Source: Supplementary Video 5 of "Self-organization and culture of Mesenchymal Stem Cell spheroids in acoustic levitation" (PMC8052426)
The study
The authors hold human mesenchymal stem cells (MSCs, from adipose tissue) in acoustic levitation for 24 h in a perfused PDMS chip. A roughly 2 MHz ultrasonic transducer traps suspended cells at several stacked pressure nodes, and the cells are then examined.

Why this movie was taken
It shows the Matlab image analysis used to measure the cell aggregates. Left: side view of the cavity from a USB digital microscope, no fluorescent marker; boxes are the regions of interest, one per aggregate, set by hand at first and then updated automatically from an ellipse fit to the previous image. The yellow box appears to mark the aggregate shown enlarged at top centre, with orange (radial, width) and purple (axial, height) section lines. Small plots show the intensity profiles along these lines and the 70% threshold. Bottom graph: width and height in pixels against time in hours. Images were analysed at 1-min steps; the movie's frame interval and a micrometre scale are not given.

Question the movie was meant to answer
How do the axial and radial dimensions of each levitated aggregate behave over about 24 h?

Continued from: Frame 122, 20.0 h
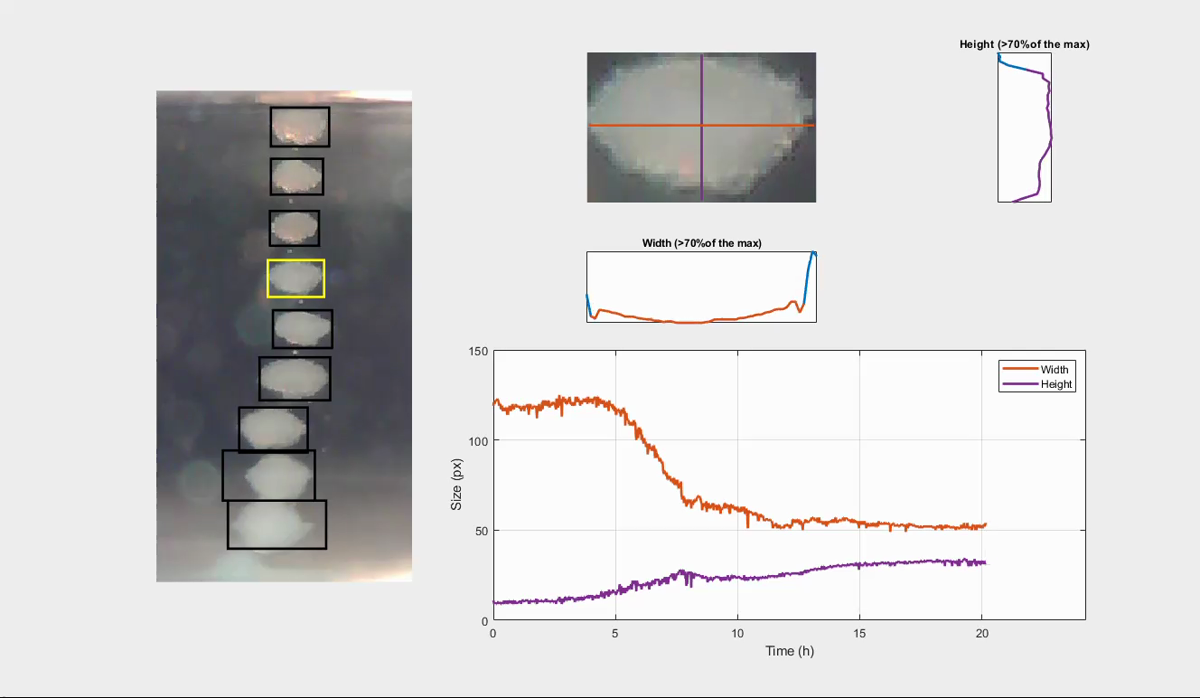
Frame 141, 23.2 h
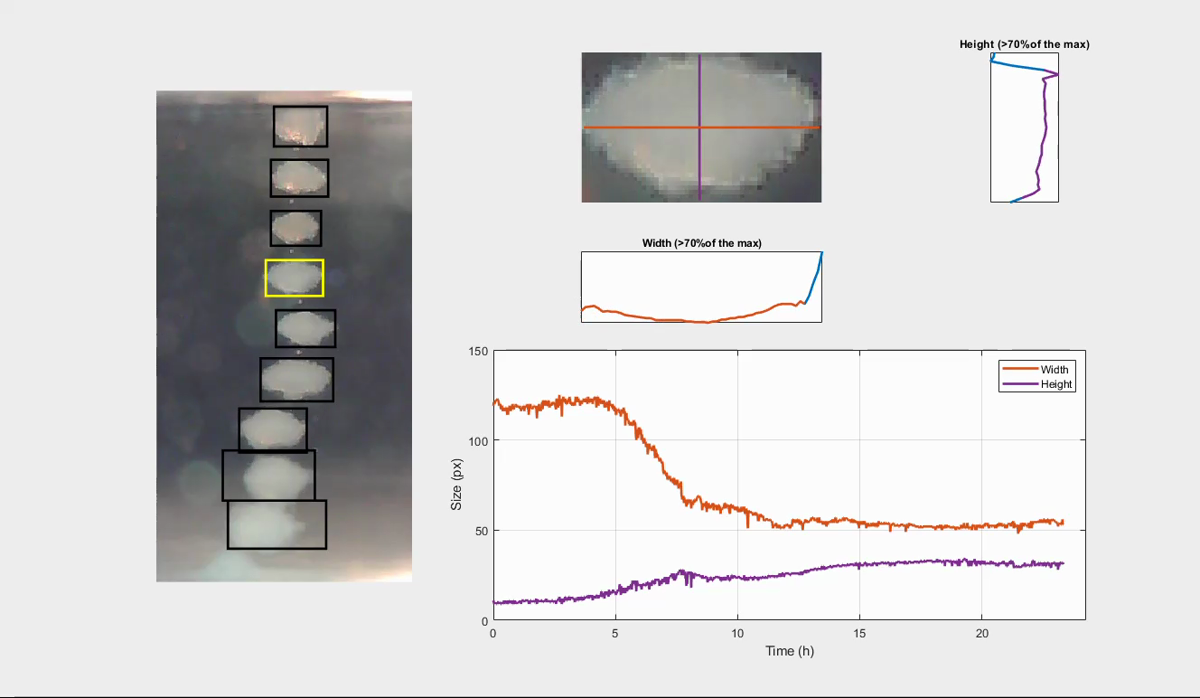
The MSC aggregates near the end of the day compact but still oblate, with the balance between tissue tension and flattening forces essentially holding. The measured aggregate stays near 52 to 53 px wide until about 21.5 h, then drifts to about 55, while its height eases from about 32 to 31 px. It is therefore about 1.75 times wider than tall, so this second plateau has not led to further rounding.

The reversal could mean slight relaxation of actomyosin tension under the axial force, or a small turn, but the left margin no longer falls below threshold within the box, so the width gain is uncertain. Each neighbour keeps to its level. The second lowest looks blunter, suggesting slow rearrangement continues. The lowest has drifted to the opposite side, yet a pale neck still seems to join the two, as a cell bridge across nodes would.

Since time zero, width has more than halved and height roughly tripled. If the aggregate is round from above, its volume has fallen to about half, nearly all of it before 11 h. That favours compaction over growth, though cell loss cannot be excluded.

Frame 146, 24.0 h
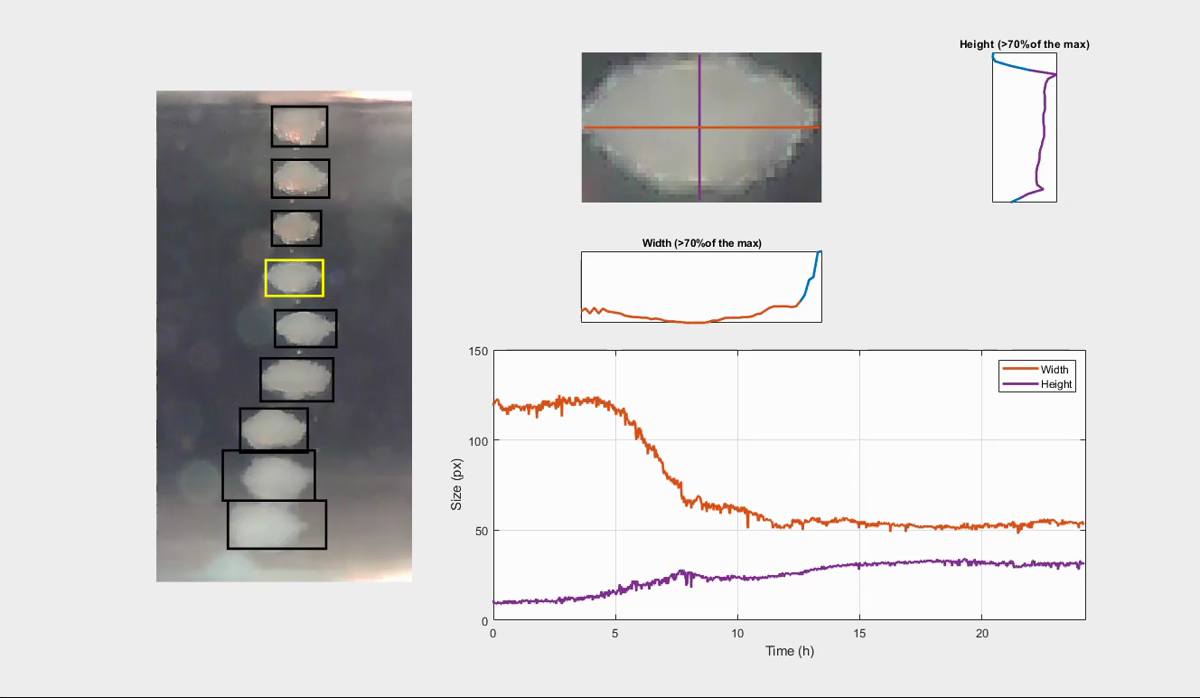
The MSC aggregates do not visibly change shape over the last 0.8 h, so the near-balance between tissue tension and the forces opposing it holds to the end of the day. The measured aggregate stays near 54 px wide and 31 px high, about 1.7 times wider than tall. The slight widening I noted from 21.5 h does not clearly continue, which argues against progressive relaxation or the tissue loosening. Small changes at its margins are no larger than frame-to-frame flicker.

All nine aggregates remain oblate in their nodes, the lowest two apparently still in contact. The measured one contracted mainly between about 5 and 8 h, then thickened slowly from about 11 to 17 h. That delayed sequence fits adhesion followed by actomyosin compaction, with the axial force probably helping to keep the final shape flattened. Time is another explanation: in other, unlevitated suspension cultures some mammary cell aggregates are still discoidal at 24 h and spherical only by 48 h (PMC6361217). Releasing the field or blocking myosin would test the mechanism, and the outlines alone cannot show whether the cells are still alive.

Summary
Acoustic radiation force holds suspended MSCs in nine stacked nodes without a solid substrate. The cells start as thin layers; the measured one is about 120 px wide and 10 px high, roughly 0.9 by 0.08 mm. It keeps nearly that width for about 4.5 h, thickening slowly, probably while cells build contacts. The lowest three layers start to narrow first, soon after 4 h, and the upper ones follow within about two hours. The measured layer contracts to about 66 px wide and 27 px high by 8 h, arching from about 7.1 h. Between about 7.4 and 8.4 h it turns about its vertical axis as one piece, which moves its hanging lobe from one end to the other and hides the hollow. Its width drifts down to about 51 px by 12 h, and its height rises from about 23 px near 11 h to 31 px by 15 h and 32 px by 17 h as the slab becomes a lens. After that it changes little, ending near 54 by 31 px, roughly 0.4 by 0.24 mm. The lowest two aggregates thicken until they appear to touch. All nine stay in their nodes and finish oblate. Adhesion followed by actomyosin contraction, opposed by the axial force, is the likeliest mechanism, but no molecule is seen.

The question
The radial dimension falls and the axial dimension rises, on different schedules. In the measured aggregate, width drops by about 55%, mostly between 5 and 8 h, while height roughly triples in two phases, about 3 to 8 h and 11 to 17 h. Both then stay nearly constant, at about 1.7 times wider than tall. The 0.0, 6.5, 10.8, 16.9 and 24.0 h frames show this clearly for that aggregate. Part of the sharp step in width near 7.7 h is the turn, not contraction. Only one curve is plotted and some boxes fit loosely, but the outlines themselves show that all nine end at roughly 36 to 48% of their starting width. The eight whose height could be followed thicken about three- to fourfold and end 1.4 to 1.8 times wider than tall. The cause of contraction is not tested.

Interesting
First, thickening precedes narrowing: by about 5 h height has risen by over half at almost steady width. Cells may pile up or loosen before compacting, or the layer may shorten along the line of sight. I am confident of the order, not the cause. A simultaneous top view and labelled nuclei would test it.

Second, sheets arch during contraction, in the measured aggregate and the second from the top, and the measured one then rotates. Arching could mean uneven tension between the two faces; acoustic force or weight could also bend them. I am confident of the turn and moderately sure of the bending. Because the aggregate is not round from above, a single side view mixes rotation with shape change. Two-angle views, myosin imaging and blebbistatin would separate these.

Third, rounding stalls as a lens with tapered, in places pointed, margins. The axial force may hold the rim in the nodal plane, matrix and crowding may stiffen the tissue, or a day may be too short: placental MSCs in hanging drops took about 36 h to assemble and another 24 h to become regular spheroids (PMC5431137). I am confident of the stall, unsure of the reason. Switching off the field would test it: quick rounding would implicate the force, a kept shape stiffness. Matrix staining and viability assays would help.

Fourth, the two lowest aggregates seem to bridge neighbouring nodes from about 17 to 20 h. If real, node spacing sets an upper size for keeping aggregates separate. I am moderately sure of the contact and cannot say whether cells have joined. Sharper imaging, or recovering the pair to see if they come apart, would tell.

